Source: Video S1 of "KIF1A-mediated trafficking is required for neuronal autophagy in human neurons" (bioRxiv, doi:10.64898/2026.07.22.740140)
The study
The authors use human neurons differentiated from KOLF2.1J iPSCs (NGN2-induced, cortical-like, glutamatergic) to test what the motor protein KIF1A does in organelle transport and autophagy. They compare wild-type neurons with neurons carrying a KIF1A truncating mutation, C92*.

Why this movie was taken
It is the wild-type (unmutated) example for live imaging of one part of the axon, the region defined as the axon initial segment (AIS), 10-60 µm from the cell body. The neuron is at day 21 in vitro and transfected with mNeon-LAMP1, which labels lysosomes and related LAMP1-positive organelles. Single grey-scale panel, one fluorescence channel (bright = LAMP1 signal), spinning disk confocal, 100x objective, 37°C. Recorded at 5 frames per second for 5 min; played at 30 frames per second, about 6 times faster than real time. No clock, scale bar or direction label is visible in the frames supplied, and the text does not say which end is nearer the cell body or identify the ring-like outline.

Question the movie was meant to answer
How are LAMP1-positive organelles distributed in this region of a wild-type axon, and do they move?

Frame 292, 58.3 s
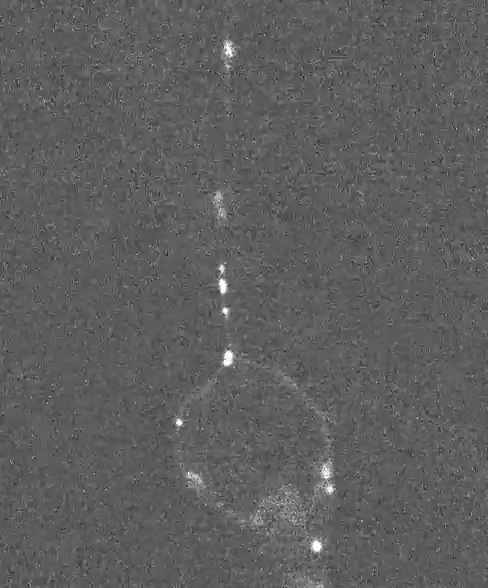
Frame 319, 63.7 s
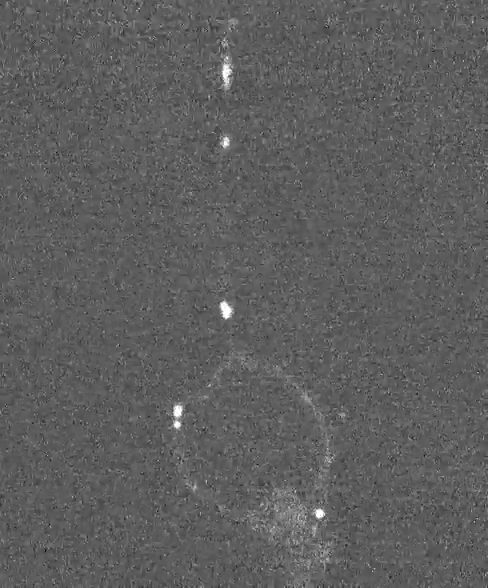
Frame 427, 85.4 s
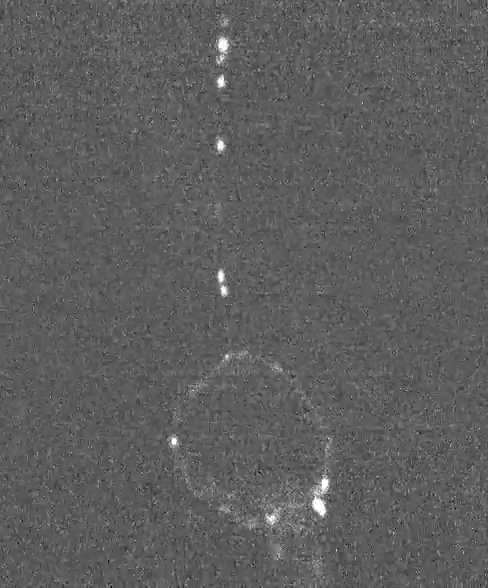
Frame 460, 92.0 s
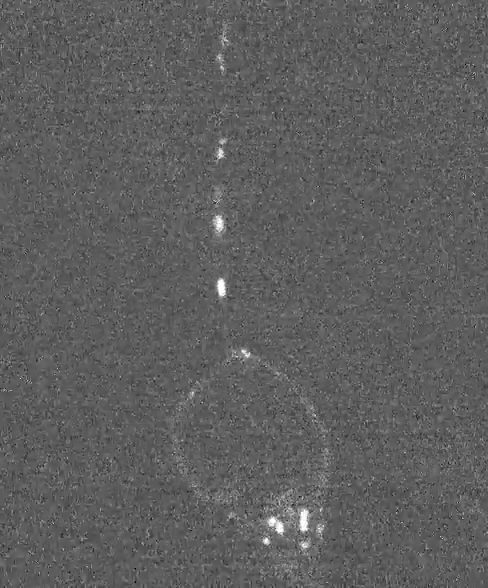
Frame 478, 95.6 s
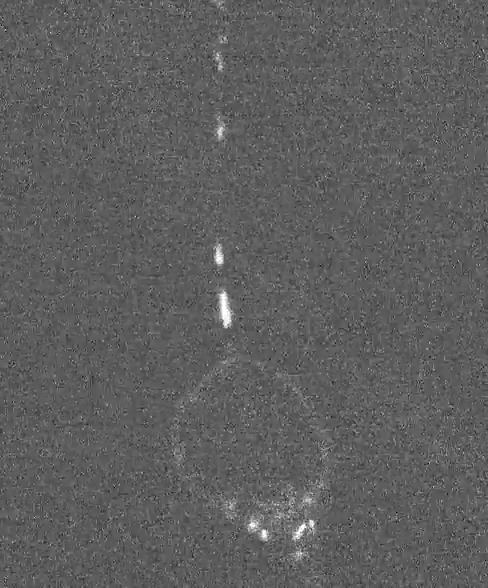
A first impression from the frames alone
LAMP1 organelles of different sizes and both directions repeatedly stop at the same 18-20 µm stretch. Seen: the sheets show an organelle near 18-20 µm at 25.7, 51.3, 58.3, 77.0, 85.4, 129.9-137.1, 180.0, 231.3-245.3, 257-265 and 283-300 s. They include outbound carriers that halt, the large inbound body that waits about 10 s, and a final organelle parked for at least 15 s. The summary stressed the 3-8 µm queue and did not pick this stretch out. Inference: a second hold zone, such as an actin patch, microtubule ends or bundle change, ER contact, branch or synapse. The field ends near 23 µm, so edge sampling could exaggerate it.

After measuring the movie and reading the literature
Lysosomes often occupy one early axon stretch
In one normal human neuron, organelles carrying a lysosome marker often occupied one short stretch of the early axon, mostly because one or a few sat there in the first 105 seconds; later arrivals did not clearly stop there more than elsewhere.

The tests that matter most partly went against the claim. The first reader saw LAMP1 organelles repeatedly stopping at one stretch near the top of the field. A kymograph of this one axon does show a sharp occupancy peak there, several times above the quiet axon below it, and organelles are present 78% of the time. Sliding time blocks along the axon rarely matches the site over the whole movie (p<=0.0155). But one unbroken 105 s occupancy carries much of this. Without it the site ranks near the 90th percentile of positions and is compatible with chance (p=0.24-0.66).

Arrivals say the same. Organelles seen entering stopped for 3 s or more in 13 of 26 visits, against 22 of 78 in mid-axon (p=0.056) and 68 of 198 over the longer axon (p=0.13). After 105 s it is 7 of 14 against 15 of 59 (p=0.10). Visits of at least 10 s are in excess, 5 of 26 against 0 of 78 and 4 of 198, but one fell largely in the codec-frozen stretch and two joined organelles already there; after 105 s only 2 of 14 remain. Outward arrivals stop more here than in mid-axon (10 of 16 against 8 of 41), inward ones do not (3 of 10 against 14 of 37). Compared directly, the two directions do not differ (p=0.23), and after 105 s they are 5 of 10 and 2 of 4. So neither 'both directions' nor a one-way checkpoint is established.

The position also needs correction. The scale bar of Supplemental Figure 2B puts the site at about 14.5-16.6 µm, not 18-20, although that panel's heading implies a longer scale. It is one of several peaks. The field edge does not create it, and a blurred crossing neurite lies elsewhere. Dimming beyond the site may exaggerate its far boundary.

What is seen is a place in one axon occupied by long residents early on and revisited later, notably at 185, 230, 256 and 272 s. A true retaining site is slightly more likely than chance placement. No cause was tested: actin, microtubule ends, ER, a parked organelle, a branch and a swelling are all open. The same neuron's farther axon has preferred positions of its own; the mutant movies cannot test this site.

The paper plots the column in Supplemental Figure 2B and, in the passages read, does not discuss it. The nearest known result is lysosomes stalling at dendritic actin patches; only the place would be new. Many labelled wild-type axons, scored per arrival and direction, are needed.

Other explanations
1) Chance position of a few long residents plus ordinary pauses elsewhere and here (about 0.40). For: occupancy not significant after 105 s. Against: later episodes at 185, 230, 256, 272 s at one place; soma-side stops 5/10 vs 4/29 after 105 s, p=0.032, though 5/10 vs 17/67, p=0.14.
2) Edge sampling (about 0.02). Against: maximum stays at 15.6 µm when the top is trimmed from 18.6 to 16.3 µm; the published kymograph appears to extend about 3 µm farther.
3) Focus (about 0.03 as sole cause). For: moving spots dimmer beyond the site (median 41 vs 88), so the distal fall may be exaggerated. Against: spot width unchanged, 7.2 vs 6.8-7.2 px; proximal fall lies in focus.
4) Crossing blurred neurite: excluded as the cause; its band crosses where occupancy is lowest.
5) Jam behind a stationary organelle: compatible with either main reading; arrivals joined a dim resident at 62-105 s. Not separable.
6) Varicosity or branch: averaged profile 14-17 px vs about 9 px at 12.7-13.7 µm, but sway and defocus could do this. Undecided.

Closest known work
Nearest: PMC6669925 (passages read): lysosomes, LAMP1-eGFP included, stall at F-actin patches by a passive barrier and myosin Va. Same: lysosomes halting at local sites. Differs: rat hippocampal dendrites, actin labelled, many cells.
PMC5581344 (passages read): peroxisomes or Rab3 vesicles arrested at actin-rich AIS hotspots after forced myosin-V recruitment. Same compartment; not LAMP1, artificial.
PMC7873188 (passages read): C. elegans synaptic vesicle precursors pause at microtubule ends in both directions; also sets aside mobile vesicles pausing at stalled ones. Cites Che 2016 on cargo slowing at stationary organelles (not opened).
PMC8302662 (passages read): LAMP1 and ER contacts at a somatic pre-axonal region; different position.
PMC11112122 (passages read): WT axons 56% stationary endolysosomes, pauses about 16 s, so long stays are ordinary.
PMC13734103 (passages read): AIS microtubules gate KIF1A-driven degradative lysosomes; no fixed stop site in the passages read.
Left as new: only the possible place, one unlabelled stretch in one human iPSC-derived axon.

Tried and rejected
My earlier reading that the site is significant apart from its long first occupancy: rejected by a check. Direction-selective checkpoint: not supported (p=0.23; 1.0 after 105 s). Stop fraction 24/36 (67%) among all tracks present after 62 s vs 14-47% in 2.3-14.5 µm windows: not relied on, because it counts residents and broken tracks; arrivals alone give 10/21 vs 18/66, p=0.11. Uniform scatter of pause segments: p=0.014 after 62 s, 0.48 after 125 s. Edge, crossing neurite and ring drift rejected. CANNOT BE RUN here: replication in a second WT AIS, actin, ankyrin-G, ER or microtubule labels, and the two frames of three not decoded. Linking is automatic and not hand-checked.

